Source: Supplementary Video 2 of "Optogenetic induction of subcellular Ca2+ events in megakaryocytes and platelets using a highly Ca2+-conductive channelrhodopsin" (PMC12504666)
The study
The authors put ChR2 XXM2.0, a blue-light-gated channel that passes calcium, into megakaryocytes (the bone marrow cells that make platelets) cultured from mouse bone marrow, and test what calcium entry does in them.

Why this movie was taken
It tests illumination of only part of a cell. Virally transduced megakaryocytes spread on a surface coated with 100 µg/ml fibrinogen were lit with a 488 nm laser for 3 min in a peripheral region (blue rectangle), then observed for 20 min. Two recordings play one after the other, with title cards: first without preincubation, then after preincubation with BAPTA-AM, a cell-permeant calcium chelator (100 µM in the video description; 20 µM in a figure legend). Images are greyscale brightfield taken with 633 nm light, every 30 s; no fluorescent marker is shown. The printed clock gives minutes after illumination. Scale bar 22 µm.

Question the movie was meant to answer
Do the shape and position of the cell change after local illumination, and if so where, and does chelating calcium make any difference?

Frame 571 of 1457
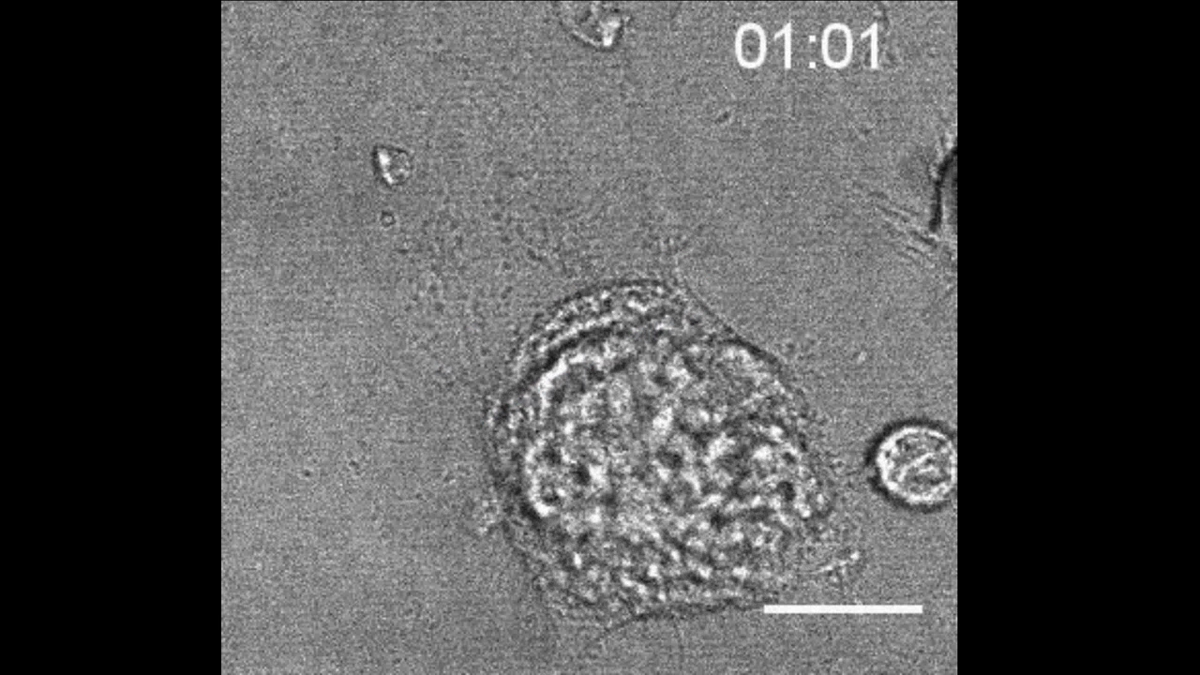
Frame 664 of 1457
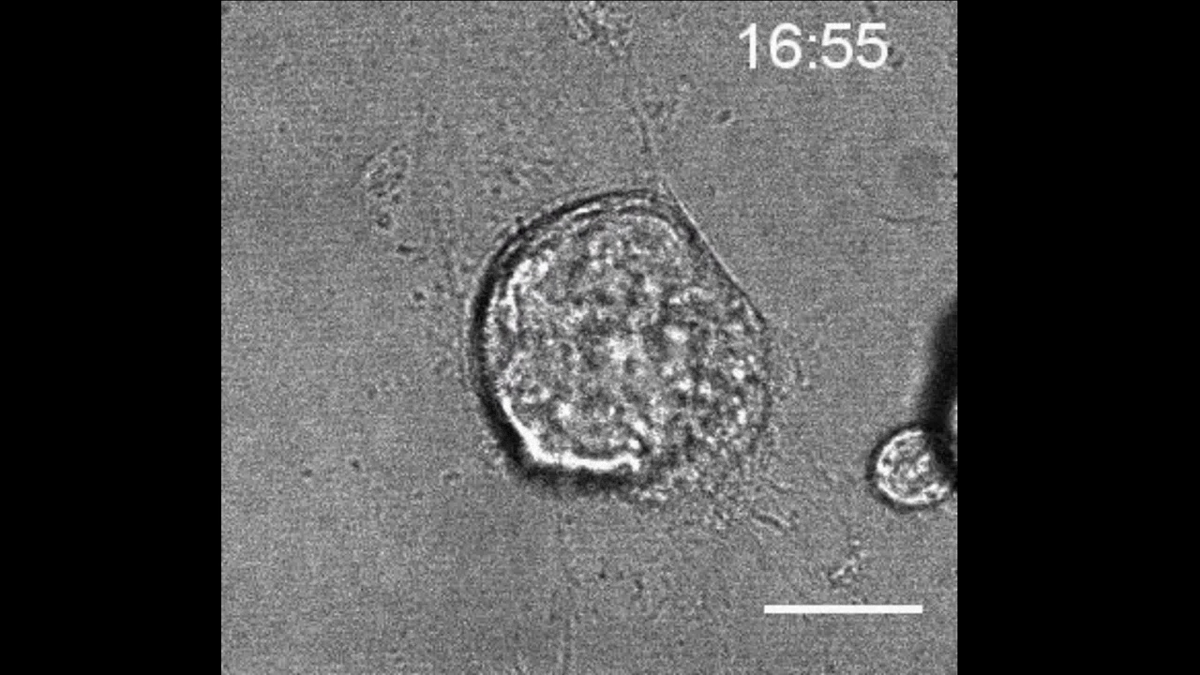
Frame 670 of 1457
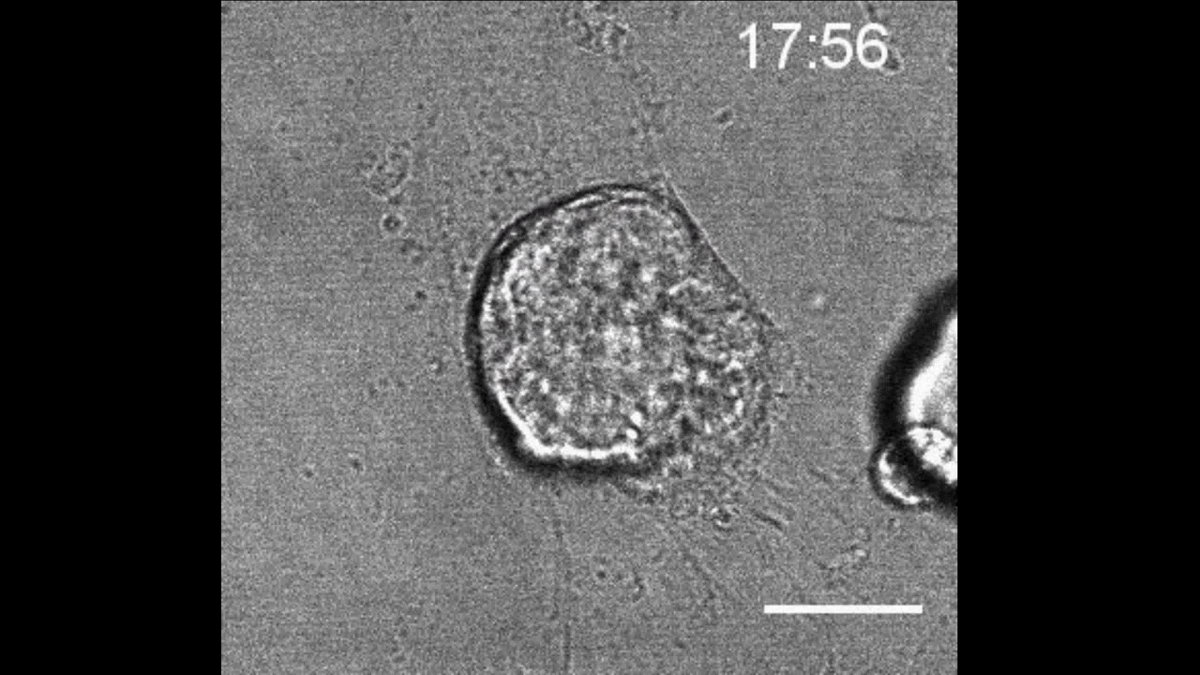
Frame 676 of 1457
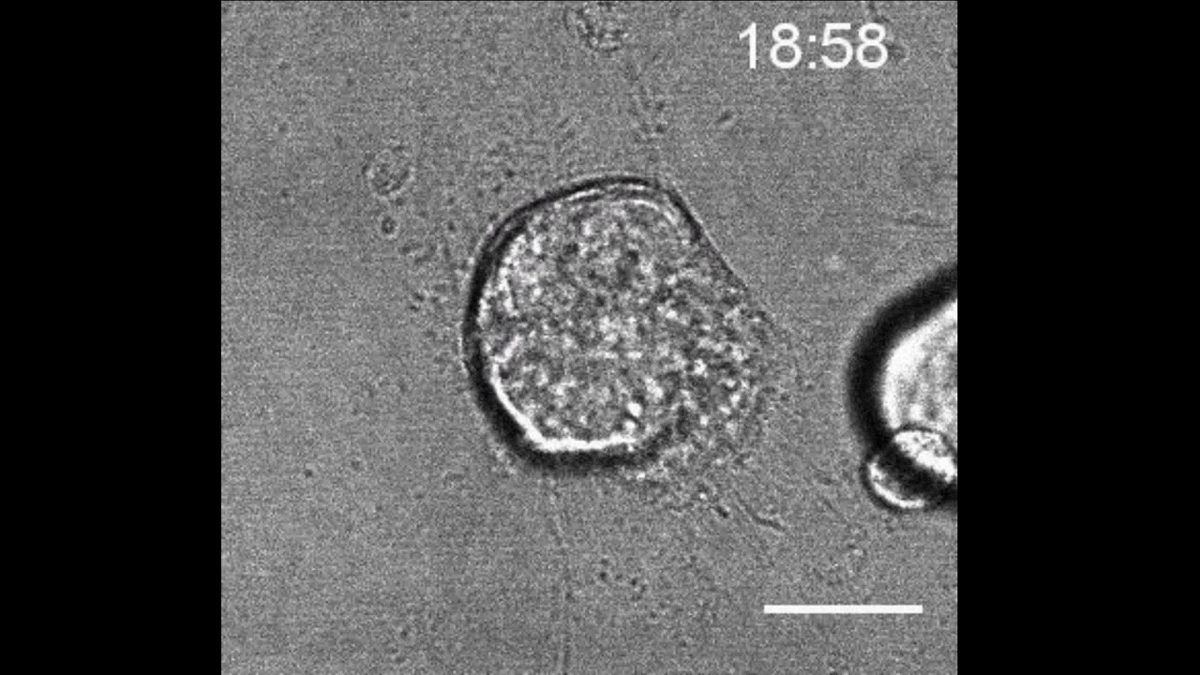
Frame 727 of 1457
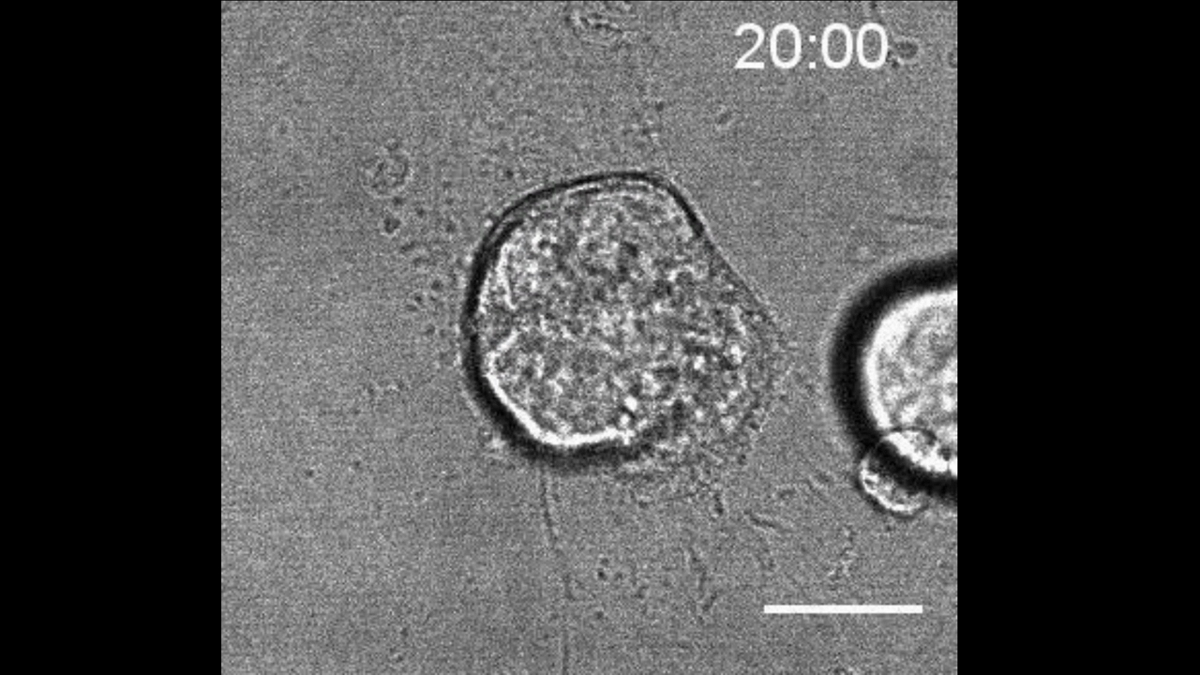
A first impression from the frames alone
A 3 min light pulse is followed by about 20 min of non-decaying movement toward the lit margin. Seen: the lit margin keeps advancing through 07:41, 14:52, 16:55 and 20:00, about 15 µm in all, at a steady or slightly rising pace; the last interval is not slower than the first. Established: channelrhodopsins close in the dark and pumps normally clear cytosolic calcium within minutes, so a response driven by residual calcium should fade. Inference: either the pulse switched on a self-sustaining polarity (for example Rap1/αIIbβ3 adhesion in front with actomyosin behind), or calcium stays raised through slow channel closing or store-operated entry, or the cell was already migrating and the light was incidental. A constant speed with no visible break fits the last option as well as the first, because no frames before illumination are shown.

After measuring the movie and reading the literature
Short light pulse, 20 minutes of cell crawling
After three minutes of blue light on one edge, one mouse platelet-forming cell crept toward that edge for the next 20 minutes, speeding up overall rather than fading, although the light-gated channel should have closed within about a minute; whether calcium stayed high was never recorded.

The deciding tests are missing: nobody recorded calcium after the pulse, blocked it after the light, or filmed the cell before the light. What follows is firm on the movement and open on its cause.

Megakaryocytes must polarise before they send platelet-forming extensions into blood vessels, and the authors ask whether local calcium entry is enough. The first reader noticed that movement lasts far longer than the 3 min pulse and does not fade.

For this cell the pixels bear that out. A kymograph along the normal of the lit rectangle shows the lit margin advancing 15.5 µm and the rear following by 21 µm in 20 min. Midpoint speed rises from 0.53 to 1.15 µm/min over four 5 min bins, chiefly because the rear lets go late while the flat cell rounds up; the last two minutes are somewhat slower. The BAPTA cell's lit edge stays within 0.4 µm.

Movement outlasting the pulse is seen in 3 of 3 unblocked recordings, one cell each, and none slows before 15 min. Up to 20 min only this cell keeps its pace: the front trace stops in Video 4 and slows in Video 3, where edges become hard to follow. This cell is also at the top of the paper's distance distribution, so it should not stand for megakaryocytes in general.

Channel off-times of 2 and 10 s, in oocytes, argue against slow closing. Earlier migration in the same direction is unlikely but not excluded: a pre-light frame in Fig. 2b shows the rear outline nearly unchanged at 0 min, by eye, but only 1-2 µm would be expected in that time. Transduced cells as a group move about 6 µm, against 2 µm without the channel, mostly toward the light.

That leaves polarity that sustains itself, or calcium that stays high. Dependence on αIIbβ3, Cdc42 and myosin IIA fits the first, but inhibitors were present throughout, and RhoA loss had no effect. I favour triggered polarity followed by crawling, as inference.

The paper already plots this cell's outlines and path through 20 min without comment on persistence in the text read; several other figures were read as legends only. The nearest other paper opened, on neutrophils, shows polarity kept by feedback but brief stimuli that usually failed to reverse it. New is only the time course in this cell type: a new case of a known kind.

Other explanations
1. Calcium stays raised through store release, store-operated entry, damage or exhausted clearance (about 28%). For: no post-pulse recording; signal still high at 3:00 of light. Against: nothing direct.
2. Slow channel closing alone, or opening by the 633 nm observation light (under 5%). Against: off-times above, though measured in oocytes; the authors use 633 nm as a non-activating control.
3. The cell was already migrating (about 10% for this cell; unlikely as the cause of the population bias). For: no pre-light sequence; non-transduced cells shift about 2 µm, some 5 µm or more. Against: the pre-light frame in Fig. 2b shows the rear outline in nearly the same place as at 0 min, by eye; speed starts low and rises. Weak: the initial speed predicts only 1-2 µm during the pulse, and the white rectangle masks the front.
4. Rounding up or focus change as sole cause (under 5%). Against: the front advances 15.5 µm beyond its start. Rounding does contribute to the late rear speed.

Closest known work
PMC12504666 (source, opened): same cell, outlines and path plotted; persistence and speed not discussed in the passages read.
PMC8595366 (nearest other paper, opened in passages): local optogenetic receptor activation in HL60 neutrophils. Same: transient local light, Cdc42 and myosin II, polarity kept by positive feedback. Differs: cells already polarised; a 12-pulse stimulus reversed 6% against 47% with continued stimulation, and some cells reverted after the light; no calcium channel, seconds to a minute. Left as new: only the time course after a local calcium pulse in a spread megakaryocyte.
Abstract only: PMC9282860 (receptor memory keeps migration after signal loss), PMC12632280 (light-controlled PLC-γ1 polarises motility); PMC3086868 (adhesion sets keratocyte persistence), a check.
Six searches found no speed-over-time account in megakaryocytes; the search covers titles and abstracts only.

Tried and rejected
Patch phase-correlation for drift failed on noise; landmarks judged by eye. Texture segmentation failed on the smooth BAPTA cell; edge kymograph used. Automatic rectangle and scale-bar detection failed in Video 4; coordinates and scale for Videos 3 and 4 were read from the frame sheets, so their µm values are approximate. The idea that no pre-light image exists was rejected: Fig. 2b has one. Slow channel closing was rejected on Fig. 1d. A general claim of non-decay to 20 min was dropped: 1 of 3 cells.

